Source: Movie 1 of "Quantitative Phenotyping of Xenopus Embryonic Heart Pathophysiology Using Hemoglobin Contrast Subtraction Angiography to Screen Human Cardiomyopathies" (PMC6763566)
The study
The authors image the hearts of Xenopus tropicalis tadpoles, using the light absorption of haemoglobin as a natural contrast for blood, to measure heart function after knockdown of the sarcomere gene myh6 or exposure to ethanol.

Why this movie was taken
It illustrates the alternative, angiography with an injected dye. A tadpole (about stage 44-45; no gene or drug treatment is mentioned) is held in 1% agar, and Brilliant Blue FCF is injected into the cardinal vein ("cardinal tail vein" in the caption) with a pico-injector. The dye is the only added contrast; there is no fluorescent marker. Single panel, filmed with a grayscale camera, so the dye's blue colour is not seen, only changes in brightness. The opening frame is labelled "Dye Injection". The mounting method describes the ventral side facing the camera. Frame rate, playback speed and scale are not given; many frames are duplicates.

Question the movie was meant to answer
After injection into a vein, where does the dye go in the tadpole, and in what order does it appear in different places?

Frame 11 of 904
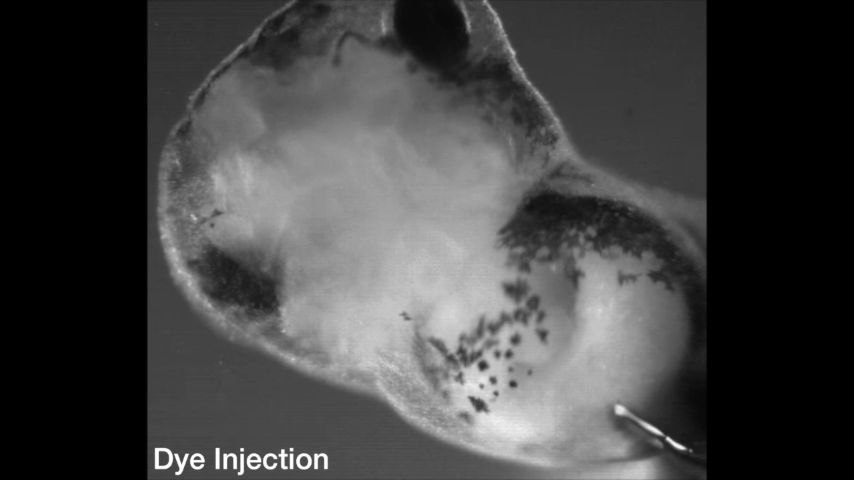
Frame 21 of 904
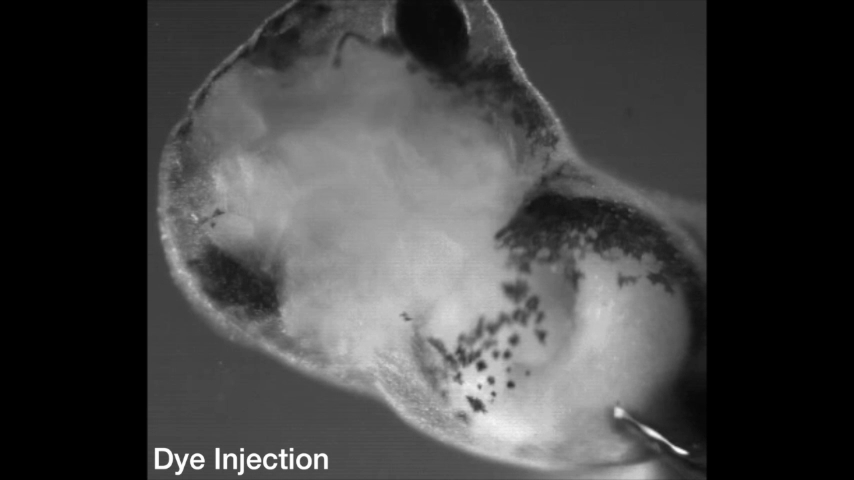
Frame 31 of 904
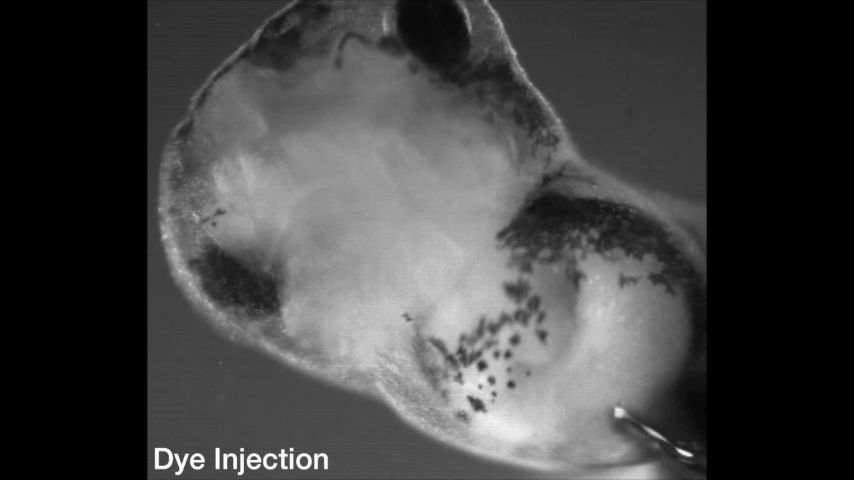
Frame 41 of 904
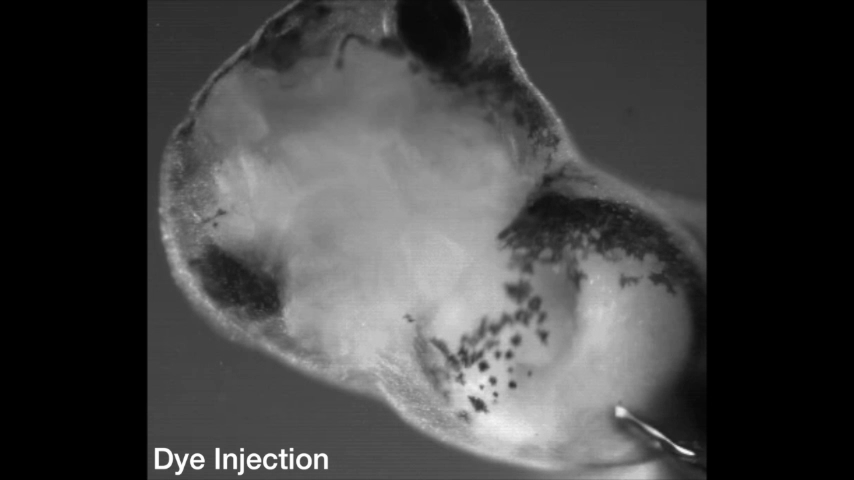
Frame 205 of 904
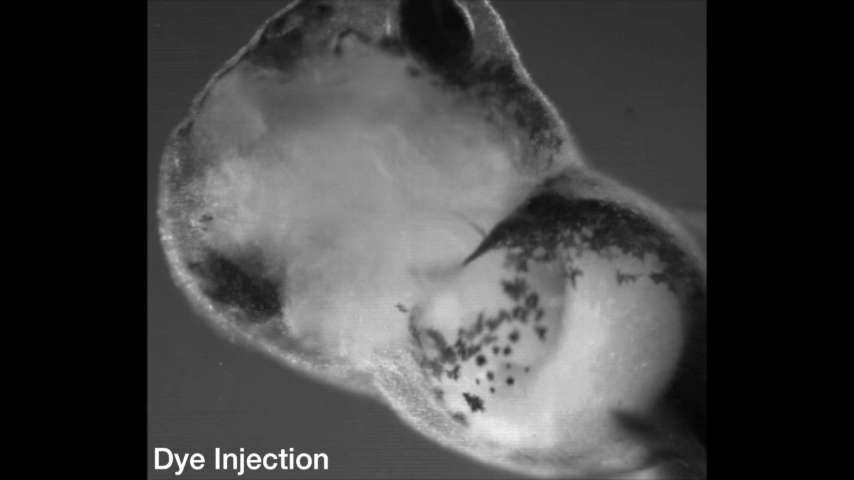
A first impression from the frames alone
A fine vessel fills away from the vein, then clears from its far end. The fine vessel lengthens toward the head from about 65 to 105, before the main channel advances toward the heart. At 129 to 205 it shortens and pales while the main channel is dark. If it is a tributary, flow reversed during injection and normal drainage then washed it out. This would mean that early dye order reports injection pressure rather than the natural route. It also suggests no competent valve at the junction, which is an inference. It could instead be a small artery or a lymphatic vessel.

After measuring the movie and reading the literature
Injected dye briefly runs backwards up a vein
In the one tadpole filmed, blue dye injected into a vein first ran up a fine side vessel toward the head and was then swept back out, far end first, as dye in the main vein moved on to the heart, which suggests that flow in a small draining vein was briefly reversed, probably by the injection.

What is missing comes first. Flow in this vessel before injection could not be read, injection pressure is not recorded, and the vessel is not identified by any marker. The movie shows one event in one animal.

Dye injected into the cardinal vein should run toward the heart. Here it first does something else. As the dyed trunk emerges from under the flank pigment, a fine vessel pointing toward the head fills from the junction outward. Its front goes from 12 px at frame 73 to 74 px at frames 109-115, while the dye front in the trunk barely moves (about 0.1 px/frame). At about frame 109-115 the two exchange roles: the trunk's front sets off for the heart and the branch shortens. All 11 sampled positions clear in far-to-near order, from frame 121 at 75 px to 209 near the junction. The front is gone by about 265 and a faint residue by about 330, although the trunk beside it stays full of dye. Parallel off-vessel paths show almost nothing. The observation is solid; only its frame limits needed correction.

The clearing order is the informative part. A vessel that normally carried fluid away from the trunk would stay dark, or clear from the junction outward. Clearing from the far end needs undyed fluid from the head side, or recoil of a blind vessel. The simplest reading is a venous tributary whose flow was reversed for about 40 frames. Near-complete clearance makes recoil less likely but does not exclude it.

The cause is less certain. Injection pressure fits: the turn-round comes within several frames of the bright needle highlight shrinking and vanishing (frames 113-125). That highlight is only a reflection and had varied earlier. Slow atrial brightness also puts the filling in one phase of a beat, so the heart may have contributed. Against the heart alone, 0 of 7 later atrial events refill the branch; an apparent rise near frame 405 in a cruder measure was not on the vessel. Speeds of branch retreat and trunk advance did not correlate consistently.

The paper does not mention the branch; its caption describes sequential venous-to-arterial flow, and none of its three figures shows the injection. Washout after retrograde injection is well known in human venography, as is pressure-driven jugular reflux. I found no tadpole description, but the physics is ordinary. The lesson is modest: in this movie the first side branch to darken should not be read as the natural route. The later order from trunk to heart to arteries is unaffected.

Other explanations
1. Back-pressure from the heartbeat rather than injection. For: slow atrial-region brightness (high at about 41 and 121, low at about 91-101) puts the filling in one phase of a beat. Against: 0 of 7 later atrial events refill the branch; the stub rise near 400-412 is not seen on the branch path (net rise 1 level or less) and the frames show no refilled vessel. About 0.2 as main cause; it may have contributed.
2. Small artery or normal headward flow. Against: fills before dye reaches the heart (about 205-221), and would stay filled or clear near end first. About 0.03.
3. Lymphatic or blind vessel with elastic recoil. For: recoil also clears far end first; faint residue to about 330. Against: dye was put in a vein and drains almost completely; in PMC3773334 intracardially injected dextran (larger tracer) at first labelled blood vessels only. About 0.1.
4. Drift, focus or dye-leak artefact. Against: off-path controls flat, sharp line after registration. Under 0.02.

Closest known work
Nearest opened: PMC13577980, human retrograde cerebral venography; contrast injected against venous flow is rapidly washed out. Same: retrograde filling, then washout by normal drainage. Differs: adult human, deliberately retrograde.
PMC10897943 (opened): jugular reflux in a dialysis patient with a high-flow shunt and valve dysfunction. Same: pressure-driven reversal in a head vein. Differs: chronic, human.
PMC3773334 (opened): Xenopus tadpole angiography and lymphangiography; the passages read say which vessels label, not the filling direction of veins.
PMC13212415 (not opened; abstract only): head and neck venous valves.
Left as new: only the setting, one tadpole's fine head vessel filling and clearing during one injection. Nine searches found no tadpole or fish report; older tadpole atlases may not be in this collection.

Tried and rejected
Streak cross-correlation for blood-cell direction in the branch: uninformative; late positive controls on arch and main vein gave no clear direction either. Left-head drift estimate locked to the black border; replaced by a flank patch. A fast oscillation of about 10 frames is spatially uniform and was treated as lighting flicker. Shared steps between branch retreat and main advance: inconsistent correlation. Stub rise near 400-412 in a box measure: not on the branch path, not a refill. Absolute speeds impossible: no scale or frame rate.

